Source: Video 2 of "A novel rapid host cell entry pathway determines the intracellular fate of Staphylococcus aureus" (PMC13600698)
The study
The authors infect cultured human endothelial and epithelial cells with S. aureus and test what host calcium, lysosomes, the membrane lipid sphingomyelin and the enzyme acid sphingomyelinase (ASM) do in bacterial entry and in what follows.

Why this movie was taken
It follows live infection of HuLEC (human microvascular endothelial cells) incubated with 10 µM of a visible-range FRET sphingomyelin probe, in 1% serum. BODIPY-TR signal shows where the probe is, FRET signal indicates intact probe, and FITC signal indicates probe cleaved by ASM. The bacteria, strain JE2, express Cerulean; they were added at 50 per cell without centrifugation. Lysostaphin, which removes extracellular bacteria, was added at 40 min. Confocal microscopy, one image per minute; the printed clock runs from 20 to 70 min. Six panels: magenta, cyan, transmitted light (top); green, red, merge (bottom). Panels are unlabelled: red is probably bacteria, green probably FITC, magenta and cyan probably BODIPY-TR and FRET (order unsure). No scale is given.

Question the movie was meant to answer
How do the bacteria and the probe signals relate in space and time during infection, and is probe cleavage seen, where and when?

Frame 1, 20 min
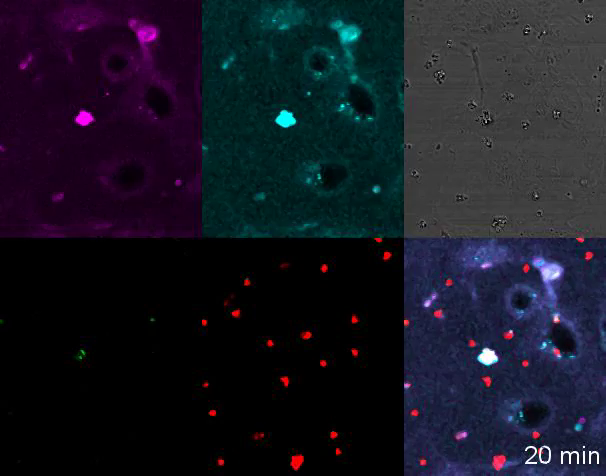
The system is a sheet of microvascular endothelial cells meeting *S. aureus*, which these normally non-phagocytic cells can nonetheless engulf. Sphingomyelin lies mainly in the outer leaflet of the plasma membrane and reaches endosomes and lysosomes by trafficking. ASM, normally lysosomal, cleaves it to ceramide; in other settings, calcium-triggered lysosome exocytosis releases ASM at the cell surface. The probe can therefore test whether bacteria meet ASM at the surface, during uptake or inside the cell.

At 20 min the cells have distributed probe through their membranes, leaving about three nuclei as dark, probe-free ovals. Perinuclear puncta, clearer in one probe channel, are probably endosomes or lysosomes. Bacteria are scattered over the layer as small grape-like clusters, most without associated probe, so they are probably still outside or surface-bound, though this single plane cannot prove it. A few touch probe-rich membrane, notably beside the right-hand nucleus.

FITC signal is almost absent, so little cleaved probe is detectable. One faint spot coincides with a bacterium above that nucleus and another with one at the field's edge: possible early cleavage, since most equally bright bacteria lack FITC, arguing against simple Cerulean bleed-through. The strongest FITC lies on a very bright probe clump, probably an aggregate or debris, where spillover is plausible. Lysostaphin comes 20 minutes from now.

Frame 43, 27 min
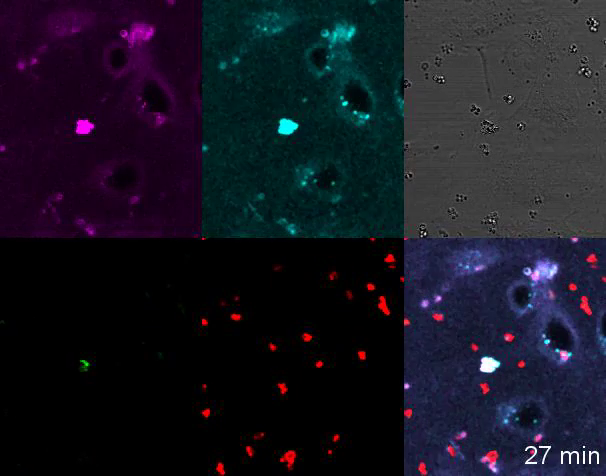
Probe-rich membrane is gathering around a few bacteria, consistent with early host uptake, but these new contacts are not yet matched by clear probe cleavage. The bacterium at the lower edge of the right-hand nucleus first lies beside probe-bearing puncta; these become fewer and brighter, and by 27 min both probe channels show a patch over it. Forming endocytic membrane or fusing vesicles could explain this, though a focus shift could also contribute.

Another bacterium meets the probe-rich cell mass at the top around 22 min, while that membrane becomes lobed, probably by blebbing. To its left, a third gains probe around 22 min as its Cerulean dims, which could mean engulfment, movement out of focus or a damaged bacterium binding probe directly. Most bacteria remain probe-free.

The bacterium above the right-hand nucleus stands apart: it drifts within the membrane-rich region and keeps a distinct FITC spot from 20 to 25 min, while equally Cerulean-bright neighbours stay near background. At 26–27 min its FITC and Cerulean dim together, as leaving the focal plane would cause, so loss of cleaved product need not follow. The probe there was probably already cut before recording began, perhaps in a phagosome. A very faint FITC trace also overlies the newly probe-associated bacterium, but it is too weak to establish ASM activity.

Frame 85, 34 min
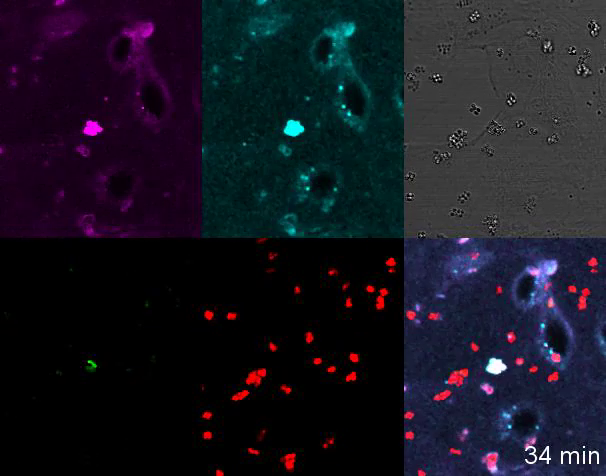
The endothelial cells are wrapping some bacteria in probe-bearing membrane, and a second cleavage site has appeared elsewhere. At the lower end of the field, a patch beside a bacterial cluster spreads into a hollow outline around it by 29–30 min and persists to 34 min. The bacterium below the bright clump lacks probe at 29 min, gains it at about 30 min, and by 34 min sits within a ring seen in both probe channels. Such rings fit phagocytic cups or new phagosomes, although probe sticking directly to bacteria remains possible and one plane cannot show closure. Neither ring carries clear FITC, so intact probe probably reaches these bacteria before ASM cleaves a detectable amount.

In the upper-left cell, a dim, probably out-of-focus bacterium has no FITC at 27 min, then gains a weak spot at 28–31 min that persists, while its Cerulean stays nearly constant. A focus change should alter both, so this looks like true local cleavage. The bacterium above the right-hand nucleus regains FITC at 31–32 min as its Cerulean recovers, supporting a product that was still there.

The patch at the right-hand nucleus has faded while its bacterium remains, so uptake there is uncertain. New clusters appear abruptly and mostly without probe, probably settling from the medium, so infection is asynchronous.

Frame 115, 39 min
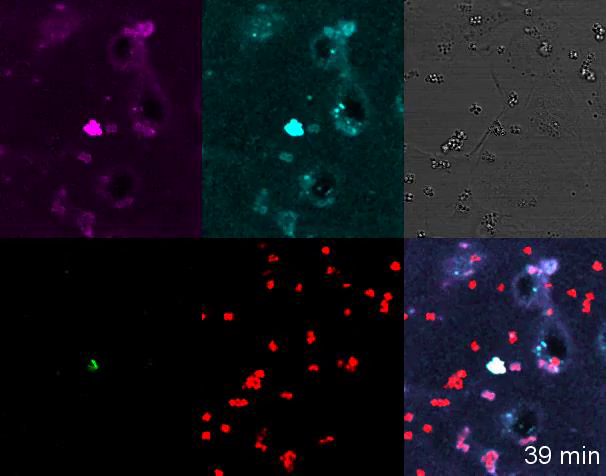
The endothelial cell around the right-hand nucleus is actively capturing bacteria. At about 36–37 min it pushes a folded, probe-bearing margin beyond the lower end of the nucleus, among several separate bacteria. By 38–39 min these have drawn into one tight group against the nucleus, and the probe signal has contracted around them. Actin-driven ruffling and retraction could gather adherent bacteria this way, though actin is not labelled. This restores support for uptake at this site.

Other encounters continue independently: the bacterium beside the bright clump acquires probe at about 35 min and keeps it, while at the lower end another bacterium joins a growing probe-bearing patch.

FITC does not build up at any of these newly probe-associated sites. It persists weakly on the dim bacterium in the upper-left cell, and it peaks at about 35 min on the bacterium above the right-hand nucleus before becoming barely detectable by 38–39 min, with Cerulean still bright. That second signal is therefore intermittent; acid quenching, loss of product or a small focus change could explain its fall. Cleavage thus already marks two bacteria that were near cells early, while fresh captures still carry intact probe, with lysostaphin one minute away.

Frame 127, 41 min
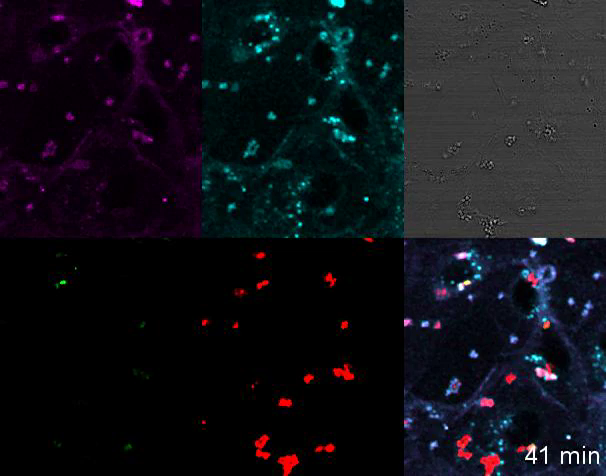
Lysostaphin has now separated exposed bacteria from protected ones. There is no image at 40 min, and by 41 min the even probe haze has halved and the focal plane cuts through the upper-left nucleus, consistent with a medium change and refocusing. Of 26 Cerulean-bearing bodies that can be followed across the addition, about a third keep Cerulean; most of the others leave probe-bearing remnants at matching positions, as expected when the enzyme cuts the staphylococcal cell wall and the cells lyse. Bacteria beside the nuclei and the large lower clusters keep Cerulean. Enclosure by the endothelial cells could protect them, but one minute of exposure may also spare dense clusters or half-enclosed bacteria.

The remnants show that probe can bind damaged bacteria directly, so probe alone is not proof of host membrane. Several survivors now show little probe, but without FITC this does not establish cleavage.

The upper-left bacterium, weakly FITC-positive and out of focus before the addition, is now a FITC-bright pair amid probe-bearing puncta that are probably endolysosomes. Its jump in brightness is largely focus, since Cerulean jumps too; the cleavage itself is older. The bacterium above the right-hand nucleus is again FITC-positive and also survives. Weak FITC is visible on the captured group and on a bacterium below the lower nucleus. Cleaved probe is thus found with lysostaphin-protected bacteria, probably in phagosomes.

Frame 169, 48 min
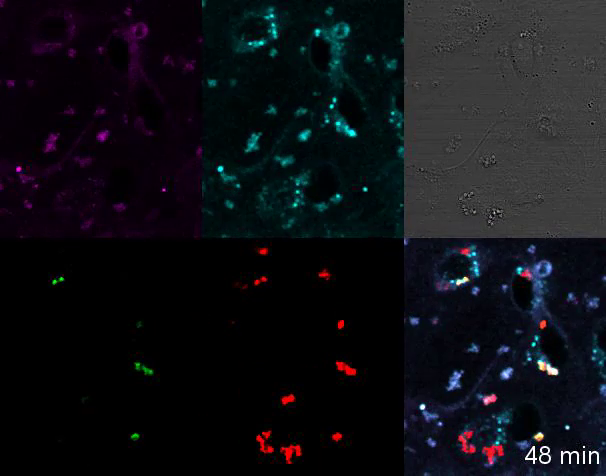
Endothelial cells are now cleaving probe around more of the bacteria they have enclosed, probably by ASM as phagosomes fuse with lysosomes. The group captured beside the right-hand nucleus has only faint FITC until about 46 min, then bright FITC across it by 48 min. The magenta-panel signal there falls from about 44 min while the cyan-panel signal persists, so magenta is probably FRET and cyan BODIPY-TR. Lost FRET, retained probe and rising FITC together indicate cleavage, about 10 minutes after the bacteria were gathered, though a pH change could also brighten FITC.

At the lower nucleus, one bacterium's FITC strengthens from weak at 41 min to bright by 43–45 min and it keeps Cerulean, while its FITC-negative neighbour loses Cerulean and leaves a probe-bearing remnant. The bacterium left of the captured group, which had carried probe since about 35 min but no FITC, also lyses at 43–45 min, and its FRET signal rises several-fold as Cerulean disappears. Early probe association therefore did not mean a sealed phagosome, whereas cleavage again goes with protection.

The large lower clusters are still Cerulean-bright without sustained FITC, which argues against bleed-through, but they begin to lose Cerulean at 47–48 min, so their protection is in doubt.

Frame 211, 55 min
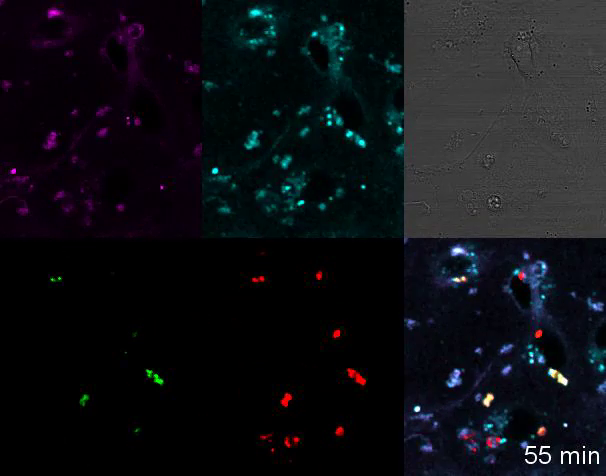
The endothelial cells continue to cleave probe at enclosed bacteria, and a second site has now followed the captured group. The bacterium left of the lower nucleus, barely FITC-positive at 48 min, brightens gradually, reaching about half its later maximum near 52–53 min, and is clearly positive by 55 min. Its FRET falls while Cerulean and BODIPY-TR remain, so the gain in FITC is matched by loss of intact probe. This is the bacterium that acquired a probe ring at 30–34 min, so about 20 minutes separate probe arrival from strong cleavage signal. The gradual rise fits progressive delivery of ASM to a phagosome, though lysosomes are not labelled. The captured group stays FITC-bright, so cleavage is asynchronous between phagosomes.

At the lower nucleus, another bacterium's FITC fades to about a third while its Cerulean persists; acid quenching, loss of the cleaved product or bleaching could explain this.

The large lower clusters fragment and lose most of their Cerulean by 55 min, exposing intact-probe signal without FITC. A bacterium above the upper-left nucleus likewise becomes a FRET-bright, FITC-negative patch at about 49–53 min. Both resemble delayed lysostaphin lysis; dense packing or incomplete uptake may have protected them temporarily. One of these clusters had been outlined by probe since 29–30 min, so such an outline is not enough to show closure.

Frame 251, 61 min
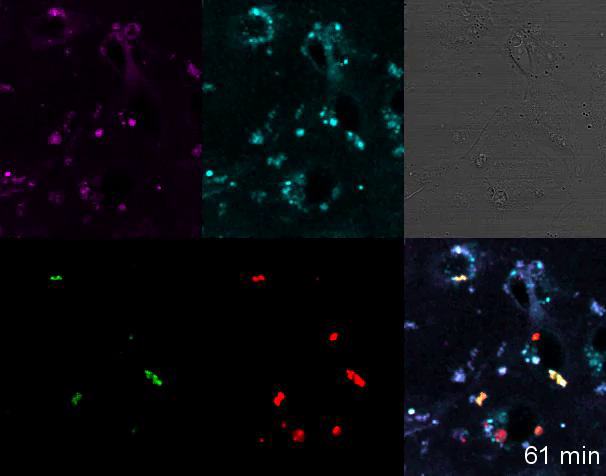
Probe cleavage is now being maintained, not spreading. No new FITC-positive bacteria appear, while the captured group and the pair beside the upper-left nucleus keep FITC, Cerulean and BODIPY-TR, and the bacterium above the right-hand nucleus keeps weaker FITC. At the captured group, BODIPY-TR persists with little FRET, still fitting ASM-cleaved probe. FITC left of the lower nucleus peaks at about 57 min and then dims although Cerulean persists; acidification, product loss or bleaching could each explain this, so FITC probably under-reports older cleavage. Many perinuclear vesicles are likewise BODIPY-rich but poor in FRET and FITC, as expected if acidic lysosomes quench the cleaved product. Among those beside the right-hand nucleus, one body becomes strongly FRET-positive by 58–61 min without Cerulean or FITC. It is probably intact probe newly delivered there, perhaps from a bacterial remnant.

At the uppermost nucleus, one FITC-negative bacterium is still visible at 58 min and loses nearly all Cerulean by 59 min. This could be lysis or departure from focus, since no clear intact-probe remnant forms there.

Beside the lower nucleus, the broken cluster's ring-like Cerulean becomes a rounded, diffuse patch. Damaged bacteria may be releasing Cerulean into a host vacuole, which would reopen the question of whether this cluster was partly enclosed.

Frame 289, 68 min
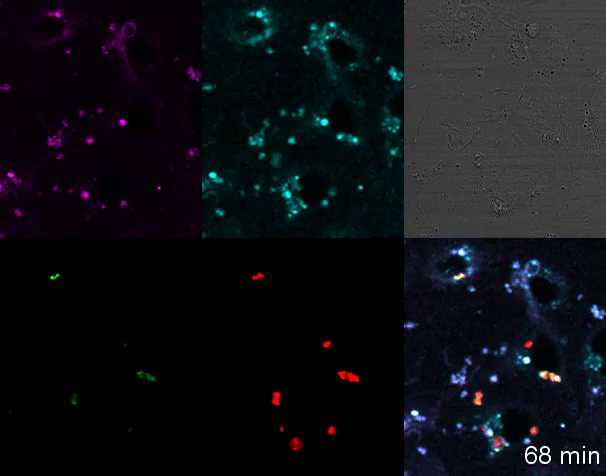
The enclosed bacteria are now losing FITC signal rather than starting new cleavage. At the captured group FITC falls steadily from about 62 min, to roughly a third by 68 min; left of the lower nucleus it also dims further. The bacterium above the right-hand nucleus loses most of its FITC abruptly between 62 and 63 min while its Cerulean stays bright. At the captured group Cerulean and BODIPY-TR remain and FRET does not return, so the probe there has probably not been replaced by intact molecules. The pair beside the upper-left nucleus stays FITC-bright, making uniform bleaching an incomplete explanation. Individual phagosomes may be acidifying and quenching fluorescein, or losing cleaved product, while small focus shifts could add to the dimming.

Between the cells, irregular FRET-positive material forms rounder puncta from about 64 min without gaining FITC. This could be endothelial uptake of probe-bearing remnants, or simple clumping. The uppermost cell is rearranging: the nuclear shadow on one side of its bright membrane fold disappears as another grows on the other side by 66–68 min, suggesting that its nucleus is moving or that overlapping cells shift. The diffuse Cerulean patch beside the lower nucleus persists, so its contents remain confined, probably in a vacuole or a coherent remnant.

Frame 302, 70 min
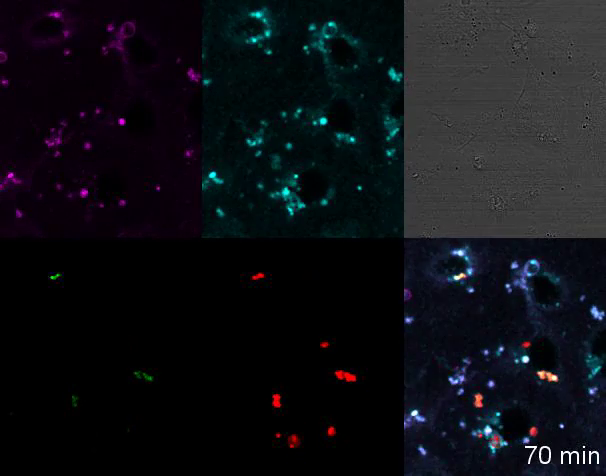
The infected cells are close to a steady state. The pair beside the upper-left nucleus keeps strong FITC, while the captured group and the bacterium left of the lower nucleus keep only weak FITC, with little further fall since 68 min. All retain Cerulean, so these bacteria remain largely intact some 30 min after lysostaphin, as expected inside host compartments. The bacterium at the right edge of the lower nucleus and the one above the right-hand nucleus also keep Cerulean but no longer show FITC; the latter's Cerulean is dimming. A probe-bearing ring without Cerulean or FITC appears at the left edge at 70 min, probably an empty vesicle or membrane bleb.

Taken together, every compact bacterial body that clearly survives has been FITC-positive at some time, two of them before lysostaphin, so absence of FITC at the end does not mean absence of cleavage. Newly captured bacteria first meet largely intact probe, and strong FITC follows about 10 minutes later at the captured group and about 20 minutes later left of the lower nucleus. This fits ASM acting mainly in phagosomes after uptake, but brief surface cleavage, or product quenched by acid, could escape detection, and neither ASM nor lysosomes are labelled.

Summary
Endothelial cells take up *S. aureus* asynchronously, and ASM, normally lysosomal, can cut sphingomyelin to ceramide wherever it meets the membrane. From 20 to 40 min, bacteria settled on the cells and a few gained patches or rings of intact probe (27–39 min). Several were drawn together beside the right-hand nucleus by 38–39 min, probably by ruffling and engulfment. Two other bacteria already showed cleavage: one above the right-hand nucleus carried FITC from the first image, intermittently, and one in the upper-left cell gained it at 28–31 min. By 41 min, just after lysostaphin and a change of focus, about two thirds of the bacterial bodies had lost Cerulean, most leaving probe-bearing remnants; bacteria beside nuclei were largely spared.

Both early FITC-positive bacteria survived. FITC then rose at a bacterium by the lower nucleus (41–45 min), at the captured group (46–48 min) and at a bacterium left of the lower nucleus (50–55 min). Large lower clusters broke up from about 47 min without sustained FITC, so their protection was probably temporary. After about 62 min FITC fell at the captured group and above the right-hand nucleus but stayed bright at the upper-left pair. By 70 min all five compact FITC-associated bodies still kept Cerulean.

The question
Cleavage is seen, locally and at bacteria. It begins before lysostaphin at two sites and is strong at others from 43 to 55 min. Almost all other bacteria, equally bright in Cerulean, show little FITC before lysostaphin, so bleed-through is unlikely. The captured group is the clearest case: by 48 min FITC is high, BODIPY-TR persists and FRET is falling, about 10 minutes after gathering. Every compact survivor at 70 min had been FITC-positive at some time, whereas lysed remnants keep FRET without FITC. This fits cleavage mainly in phagosomes after uptake.

Probe association is a poorer guide. Of the bacteria that gained probe before lysostaphin, one left of the lower nucleus became FITC-positive about 20 minutes later, one beside the captured group lysed at 43–45 min, and a ringed cluster broke up by 55 min. In vitro this probe is cut by ASM but not by *S. aureus* β-toxin, and neutral sphingomyelinase 2 does not cleave it either (PMC11358447), which favours ASM, but ASM is not shown directly here. Brief surface cleavage and quenched product remain possible; channel assignments are inferred.

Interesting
1. FITC fades while Cerulean remains: at the lower nucleus after about 49 min, and at the captured group and above the right-hand nucleus after about 62 min. Phagosomes may acidify and quench fluorescein, or lose product; fairly sure of the fading, unsure of the cause. Test with bafilomycin or a pH-insensitive probe.

2. Phagosomes differ: one gains FITC within about 10 minutes of capture, its neighbour about 20 minutes after acquiring probe, and the upper-left pair stays bright from about 30 min onward. Lysosome fusion may vary in timing or extent. Moderately sure, given few events and one plane. Test with LAMP1 or Rab7 reporters in z-stacks, with ASM inhibition or knockout.

3. Cerulean beside the lower nucleus becomes rounded and diffuse by 61 min and stays confined to 70 min. Damaged bacteria may be leaking protein into a host vacuole, perhaps one that sealed late or let lysostaphin in. Low confidence, as a coherent extracellular remnant could look similar. Test with a membrane-impermeant dye, labelled lysostaphin and correlative electron microscopy.

